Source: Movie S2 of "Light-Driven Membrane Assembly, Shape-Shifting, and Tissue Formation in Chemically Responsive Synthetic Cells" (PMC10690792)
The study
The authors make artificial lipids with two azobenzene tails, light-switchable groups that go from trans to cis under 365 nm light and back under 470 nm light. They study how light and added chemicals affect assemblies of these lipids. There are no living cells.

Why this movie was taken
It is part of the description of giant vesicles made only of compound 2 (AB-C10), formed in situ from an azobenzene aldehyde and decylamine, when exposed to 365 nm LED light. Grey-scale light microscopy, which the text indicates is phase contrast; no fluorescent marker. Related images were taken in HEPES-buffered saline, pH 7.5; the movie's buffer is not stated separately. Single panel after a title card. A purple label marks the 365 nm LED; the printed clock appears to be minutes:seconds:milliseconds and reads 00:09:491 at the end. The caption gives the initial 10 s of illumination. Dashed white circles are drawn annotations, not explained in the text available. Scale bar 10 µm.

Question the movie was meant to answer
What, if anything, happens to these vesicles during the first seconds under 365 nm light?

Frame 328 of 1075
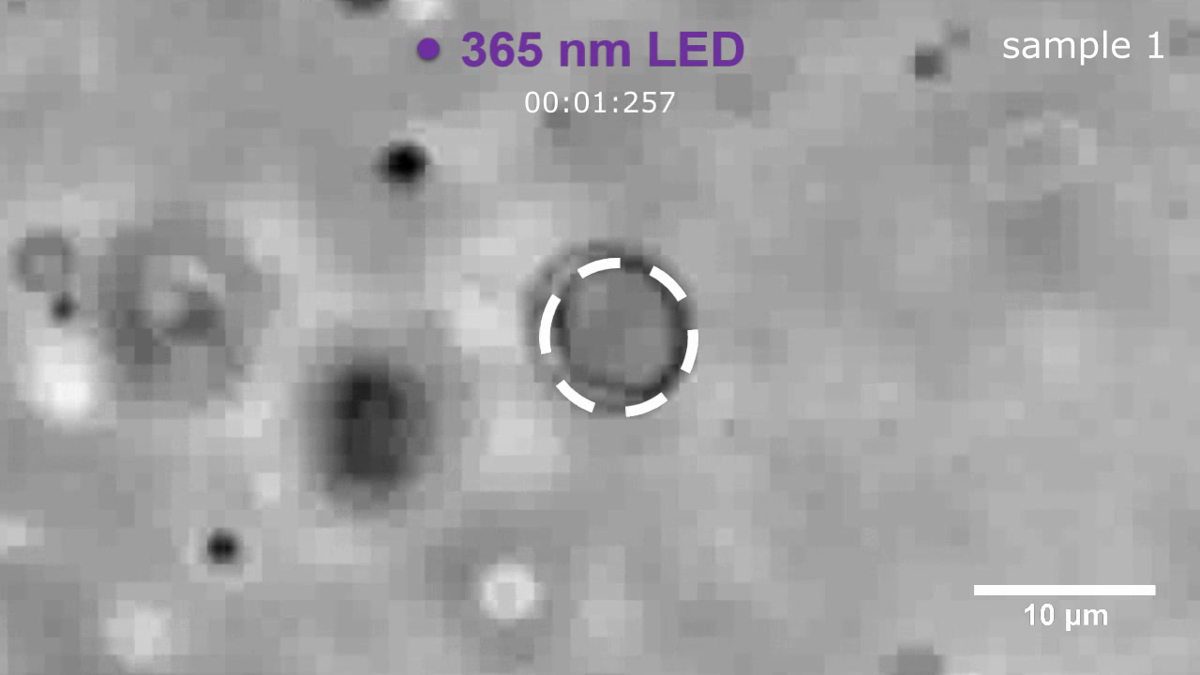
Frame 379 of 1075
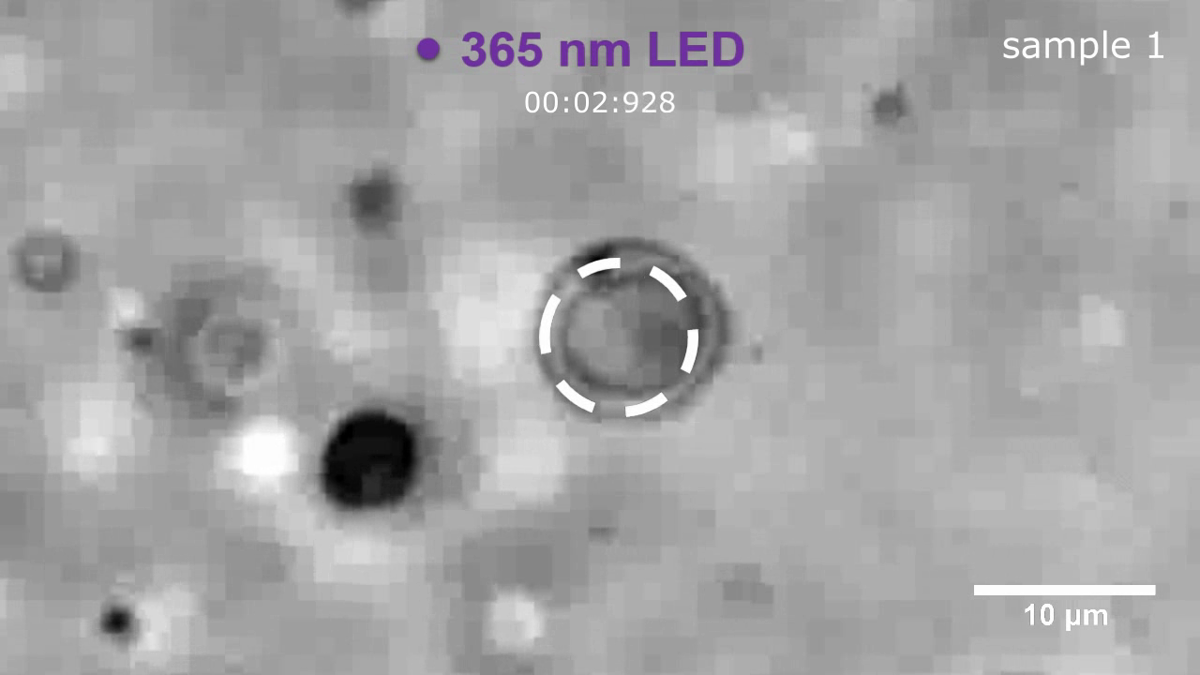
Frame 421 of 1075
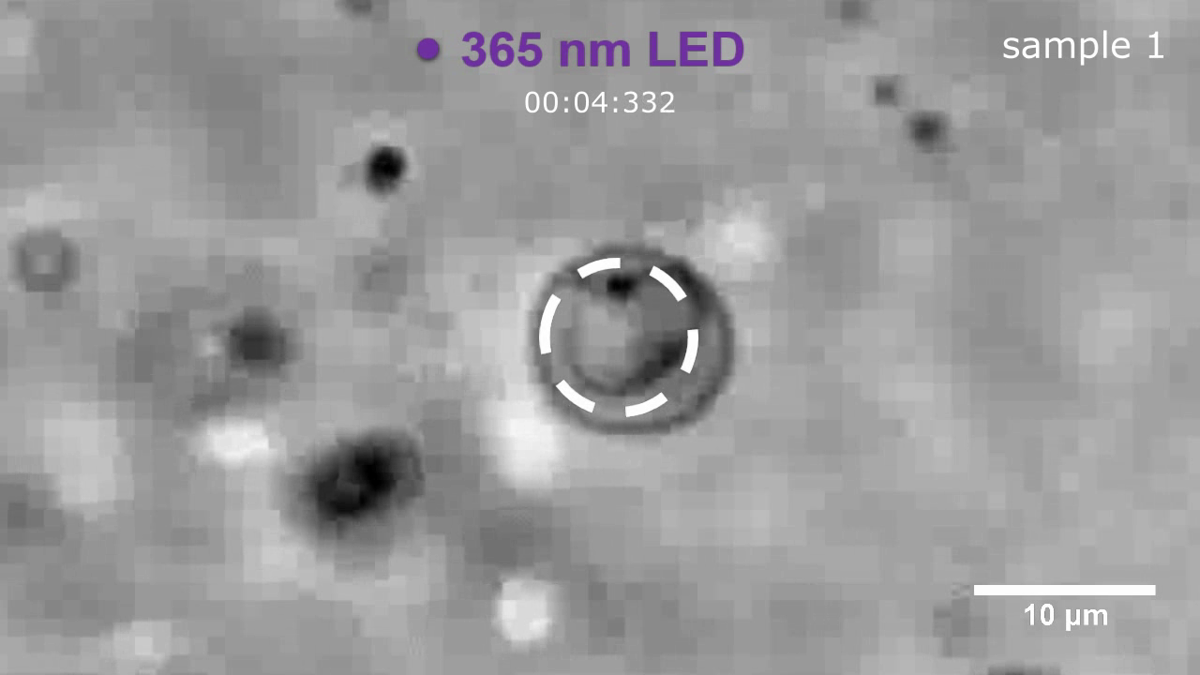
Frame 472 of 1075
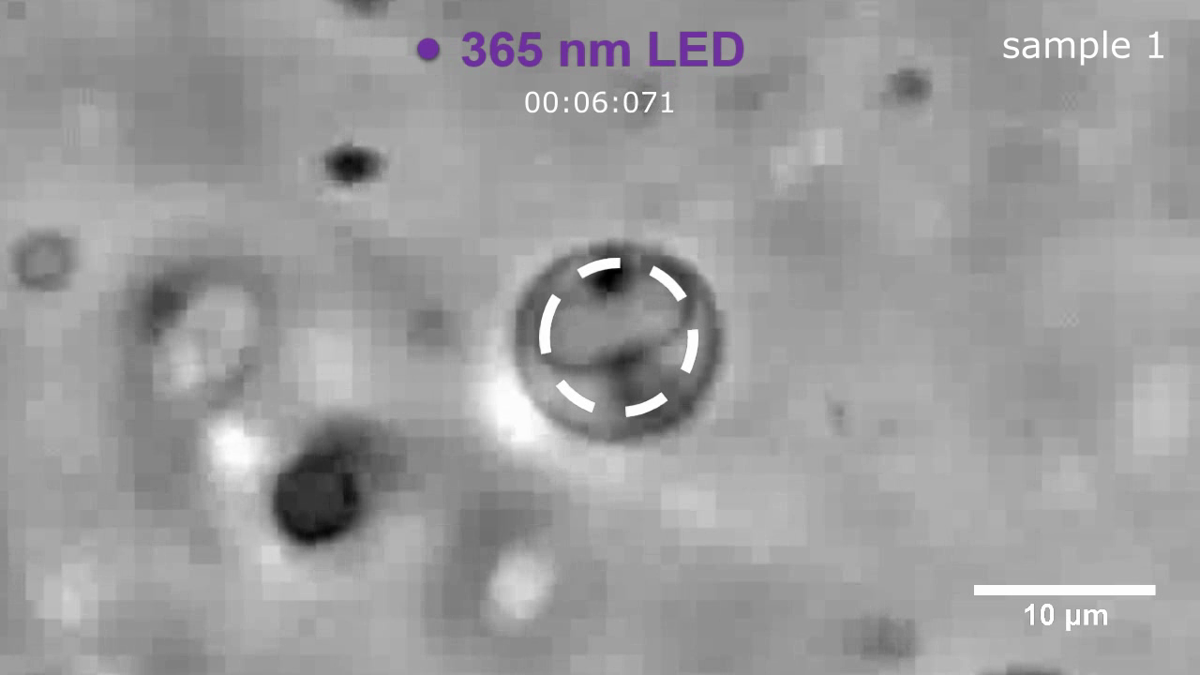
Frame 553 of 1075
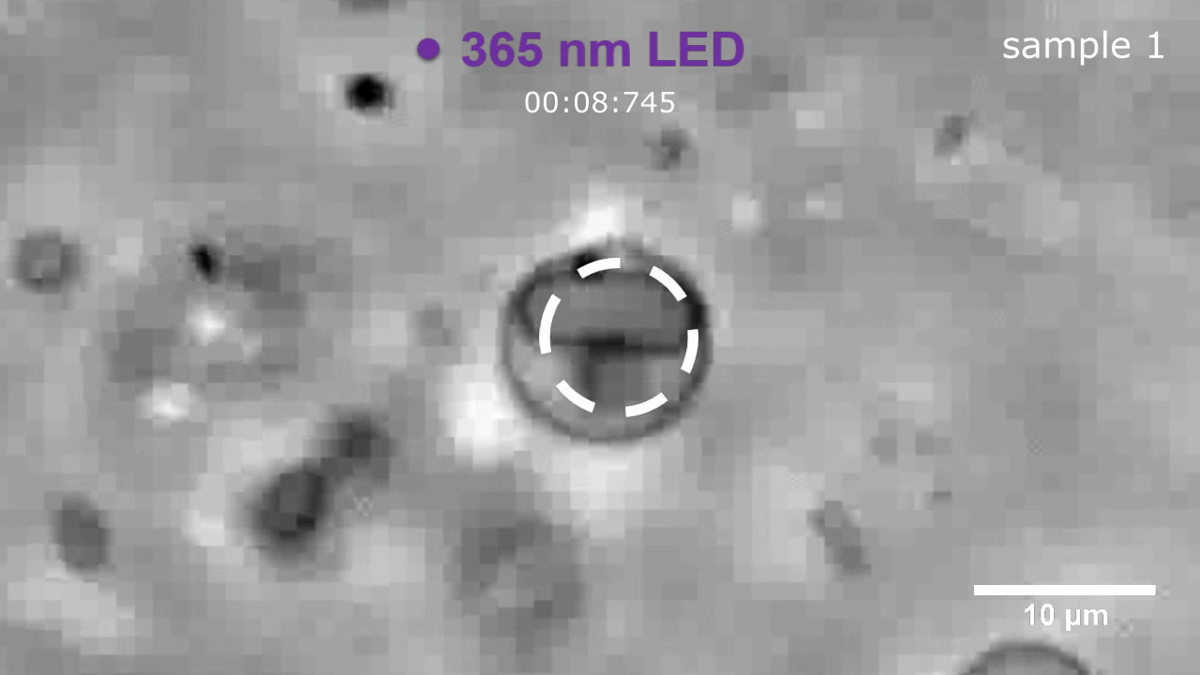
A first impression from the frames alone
If the vesicles really swell, what drives the water in, and do solutes enter too?. As a sphere, sample 1 more than doubles its volume while its outline remains smooth. Extra area alone makes a vesicle floppy and does not pull water in. In a saline medium, an intact membrane that traps solute would resist this dilution. Sustained swelling therefore suggests a light-leaky membrane that also lets solute pass, or an interior that was already hypertonic. The widening of about 1 µm in about 1 s (frames 328-379) is also fast for water crossing an ordinary bilayer under a weak osmotic drive. The movie's buffer is not stated, so this remains inference.

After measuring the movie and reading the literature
Light-struck vesicles may flatten rather than swell
Three azobenzene-lipid vesicles look 37-68% larger in outline under ultraviolet light, but this need not mean that water entered: a little extra membrane could simply flatten them, although their height was never imaged.

The question was what pushes water into azobenzene-lipid vesicles that seem to double in volume within ten seconds of 365 nm light. What is missing comes first: no file shows vesicle height or solute, so the cause is inferred.

What is seen: 3 of 3 circled vesicles widen, by x1.68, x1.61 and x1.37 in outlined area. The third has a drifting baseline. As spheres they would gain x2.18, x2.04 and x1.60 in volume.

A wider outline is not proof of more volume. A sphere that gains a little membrane at fixed volume can flatten and show a wider disc. The three outlines need 12, 10 and 4% extra area that way, against 68, 61 and 37% as spheres. One circled vesicle becomes visibly non-round, and a neighbour lengthens along one axis only, as slack membranes do.

Movie S3, with the same lipid, offers a volume check, since its vesicles turn into rods and back. Over three light cycles the median rod volume was 0.96 of the start; 56 of 67 vesicle-cycles, many of them repeat visits, lay within 0.8-1.2 and none reached 1.4. The check is indirect: 0 of 67 widened as much as the S2 vesicles. The 3 that widened by at least x1.2 ended at 0.88, 0.99 and 1.07. At x1.1 the test does not discriminate (7 of 14), and early widening correlates weakly with rod volume (r = 0.36). The largest S3 vesicle gives 0.68-0.69 in every cycle and does not fit an axisymmetric rod of constant volume. Only one vesicle, in Figure 3C, links strong widening to a rod; by eye its rod holds 116-127 µm³ against 137 at the start and 248 for a spherical 6 s stage.

The first reader was right that osmotic entry would be too fast: permeabilities of 30-100 µm/s need 0.67-0.2 Osm, and the buffer totals 0.121 Osm/kg. A leak, in turn, supplies no inward push. I put flattening at about 70%, membrane-fed sphere growth at 12% and a leaky membrane at 8%.

The source paper reports the widening as about 30% surface expansion (Figure S11). If these vesicles are oblate, its 126% mean would mean only about 2% real area gain; that is conditional. The caution itself is already printed for azo-PC vesicles (PMC10625111). A confocal side view with a trapped, non-binding dye would decide.

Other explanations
A. Light-leaky membrane letting in water and solute (the first reader's main suggestion), about 8%. For: UV-opened pores are reported in another azobenzene vesicle (PMC9780837); the weak r = 0.36. Against: a pore gives no inward drive; 0 of 67 S3 rods hold 1.4 times the starting volume. Untested: solute exchange. Figure S14 shows dextran and PEG held inside, without 365 nm light in the legend.

B. Osmotic swelling of a hypertonic interior, about 3%. At 0.36 µm/s radius growth, water permeabilities of 30-100 µm/s need 0.67-0.2 Osm, while the buffer totals 0.121 Osm/kg (Table S8). The permeability range is general knowledge, not measured for this lipid.

C. Real sphere growth fed by stored membrane, about 12%. Sample 1 has an inner vesicle and dark inclusions, so extra area is possible in that 1 of 3; the other two look simple. It would explain why S2 exceeds S3. Water entry stays unexplained.

D. Focus or halo as the whole cause, about 5%. Rims stay sharp in most frames. More likely for the lower sample 2 vesicle.

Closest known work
PMC10625111 (opened), nearest: azo-PC giant vesicles under 365 nm 'increase in size', but area cannot be read from the outline because a vesicle that looks spherical 'can be flattened due to gravity into an oblate shape'; electrodeformation gives area gains up to about 25%. Same: azobenzene lipid, UV, apparent size increase, the same caveat. Differs: phospholipid in sugar solutions; here a pure in-situ imine lipid in saline. Left as new: only applying that caveat to this paper's 26-30% figure, with the volume counts from Movie S3.
PMC9780837 (opened): azobenzene amphiphile in POPC vesicles; UV shape change, pores, sucrose leak over minutes. Same: light-leak idea. Differs: solute exchange without swelling, other lipid.
PMC6096984, PMC9536078 (not opened, abstracts only): light-driven area increase and budding; photolipid-doped vesicles.

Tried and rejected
Rim tracing under the dashed circle was unreliable, so ratios use circle-free baseline frames; late frames of the lower sample 2 vesicle still touch the circle and may be underestimated. A first estimate on the largest S3 vesicle alone suggested about 30% volume loss; it repeats in all three cycles for that vesicle but not in the group, so no general loss is claimed. The first early-widening test crashed on empty matches and was rerun. That test keeps only vesicles that are round before, become rods and stay findable: 21 of 67, 22 of 73 and 24 of 65 detected objects; the 67 vesicle-cycles include repeat visits to the same vesicles and are not independent. Merged objects in S3 (e.g. frames 160, 958, 973) were discounted. Phase-contrast grey level was not used as a height gauge.

